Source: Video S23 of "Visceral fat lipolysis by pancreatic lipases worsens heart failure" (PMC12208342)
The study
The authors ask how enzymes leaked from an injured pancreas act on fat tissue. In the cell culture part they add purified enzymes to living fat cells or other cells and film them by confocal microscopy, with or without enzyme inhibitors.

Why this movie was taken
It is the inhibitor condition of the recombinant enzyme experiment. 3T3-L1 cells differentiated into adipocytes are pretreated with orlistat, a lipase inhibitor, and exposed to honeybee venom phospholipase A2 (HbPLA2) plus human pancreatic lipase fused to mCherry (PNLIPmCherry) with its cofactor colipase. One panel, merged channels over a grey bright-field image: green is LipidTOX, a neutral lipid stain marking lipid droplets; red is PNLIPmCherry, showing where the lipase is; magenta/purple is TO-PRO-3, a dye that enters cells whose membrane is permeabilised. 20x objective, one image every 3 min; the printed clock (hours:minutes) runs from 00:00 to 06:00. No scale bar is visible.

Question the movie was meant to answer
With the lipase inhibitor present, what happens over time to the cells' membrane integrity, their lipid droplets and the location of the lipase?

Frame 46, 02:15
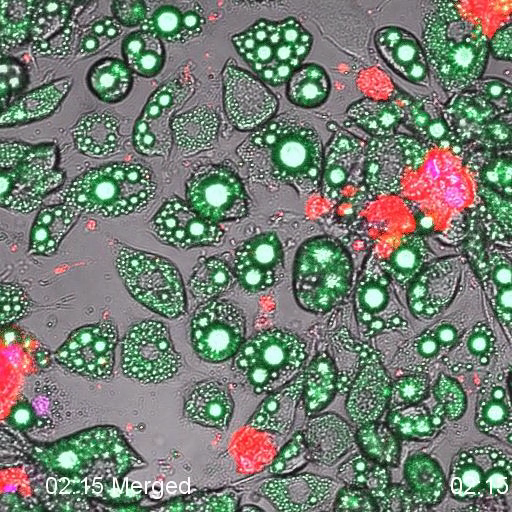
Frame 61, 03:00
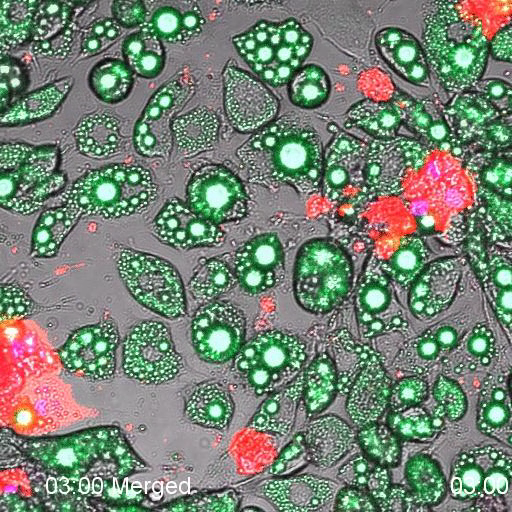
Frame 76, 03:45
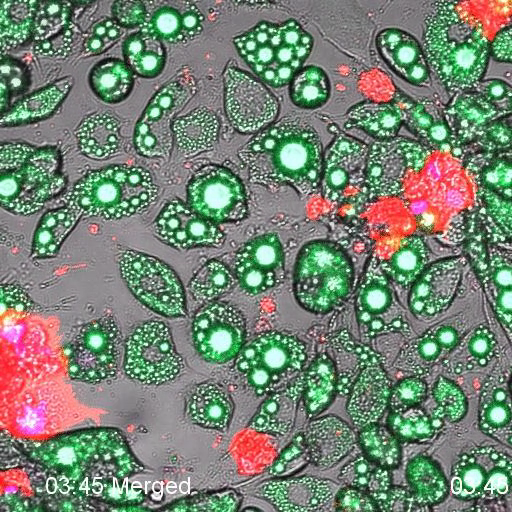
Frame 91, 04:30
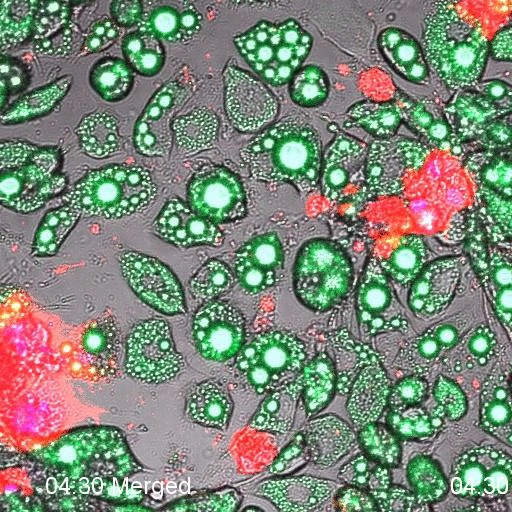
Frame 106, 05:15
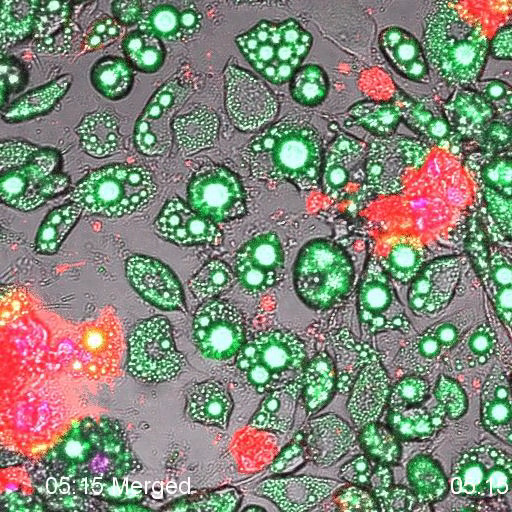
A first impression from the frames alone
Two large droplets are replaced by one at the moment of dye entry, before lipase reaches them. Seen: the two largest droplets are separate at 03:36 to 03:39. By 03:42 to 03:45 one larger LipidTOX-bright droplet lies there, while the nucleus becomes TO-PRO-3-positive. PNLIPmCherry is only at the contact margin and does not coat the pooled droplet until about an hour later. Droplets in adipocytes are normally stabilised by phospholipid and perilipin coats. Inference: HbPLA2 or its products may enter with the first lesions and strip the coat, making droplet fusion an early effect of the phospholipase. Calcium entry, swelling or contraction pressing droplets together are alternatives.

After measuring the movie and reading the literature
Fat droplets merge before lipase fills the cell
In fat cells attacked by a phospholipase together with pancreatic lipase, large fat droplets merge while the labelled lipase is still seen only at the cell's edge (1 measured cell here, 5 of 5 readable cells without the inhibitor), whereas phospholipase alone opened 11 of 11 followed cells without large droplets merging in the next 30 minutes, so the phospholipase is probably not the trigger.

The decisive tests (catalytically dead lipase on film, added lipolysis products, labelled droplet coat) are not available, so cause and mechanism are untested. What can be said is that the event is real and that the first reader's suspect, the phospholipase alone, is a poor fit.

An adipocyte keeps its fat in droplets separated by a thin coat. In S23 one measured cell beside lipase-filled neighbours has two mergers, at 03:30-03:33 and 03:39-03:42. Droplet areas fit addition of volumes (predicted 80 and 114 px; observed 82 and 105-125), though cores saturate and there is one plane. Nuclear dye begins to rise with the first merger. Lipase is at the contact edge but is not seen around the pooled droplet until 45 minutes or more later. Lipase too faint for the display remains possible.

The paper's other movies separate the suspects. With HbPLA2 alone (S16), 11 of 11 followed cells take up dye and lose their outlines, and 0 of 11 merge large touching droplets in the next 30 minutes. Against a clean negative, 2 of 11 merge a pair two to three hours later, while an unexplained red background is rising. With HbPLA2 and active lipase (S20), 5 of 5 well-framed cells collapse from many droplets to few large ones while the lipase front is still at the edge. Dye timing in S20 was inconsistent between boxes and is not claimed; summed volume in one cell also was not cleanly conserved. A small red rise before merging was matched in an untouched cell. Figure S17, with catalytically dead lipase, shows outlined dye-positive cells with clustered droplets at 8 h, at low resolution.

My best reading, an inference at about 50%, is that active lipase at the edge, or its products, destabilises droplet coats. Its main weakness is that S23 contained orlistat and bulk fatty acid release was low, so activity would have to be residual or local. Contraction may assist.

The paper calls droplets in rare dye-positive S23 cells intact, shows this condition only at 0 and 6 h (Fig. 7D2) and counts droplet number; I found no mention of merging. The nearest paper I opened, PMC3009727, shows drug-triggered, volume-conserving fusion in the same cell type. This is therefore a new trigger for a known behaviour: one cell measured here, five scored by eye in S20.

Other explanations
1. HbPLA2 itself strips the coat (first reader): about 12%. For: HbPLA2 alone releases perilipin-1 and hydrolyses phospholipids (paper text); 2 of 11 S16 cells merge late. Against: 0 of 11 within 30 min of dye entry.
2. Lysis, calcium or swelling is sufficient: about 8%. Against: the same 11 cells lyse without prompt fusion.
3. Contraction pressing droplets together: about 10%. For: the S23 cell's left tip retracts at f72 and its outline collapses at f75. Against: S16 droplets already touch and do not merge promptly. May assist.
4. Lipase binding without catalysis, or lipase below display threshold: about 15%. For: orlistat blocks catalysis, and a faint red ring is visible round a droplet in S20 at f66. Against: S17. In cell H the core red rose 28 to 38 before merging, but an untouched cell rose 26 to 34 over the same frames, so that rise is not specific.
5. Projection artefact: about 5%. Against: two area additions, persistence to f121, serial mergers in S20.

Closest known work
PMC3009727 (opened in passages) is nearest: in 3T3-L1 adipocytes no fusion under control conditions, rapid fusion of touching large droplets after H-89, ML-7, SR 59230A or propranolol, volume conserved, probably through a biophysical property of the drugs. Same cell type, event and volume behaviour; different trigger, no pancreatic enzyme or lysis. Left as new: merging with pancreatic lipase plus phospholipase, before lipase visibly fills the cell, and not promptly with phospholipase alone.
PMC12208342 (source, opened): same movies; reports entry and droplet loss, not merging.
PMC12692553, PMC10866454, PMC4755750 (search abstracts only; not opened): monolayer composition, phosphatidylcholine supply and CIDEA govern coalescence.

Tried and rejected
Automated droplet counts in S16 were too noisy to use and undercounted the S23 cell. Dye timing for S20 cell H was withdrawn: the 70-71 onset in a check is not reproduced in a slightly different box, which gives f78, and neighbours can leak into either box; the earlier claim '12-15 min before dye' is therefore dropped. S20 crops C, D and G were badly framed. An early sub-threshold lipase rise in cell H was tested and is matched by an untouched cell. A twelfth S16 strip had no bracketed dye onset and was left out of the 11; large droplets there also merge after f183. Small-droplet mergers were not scored.

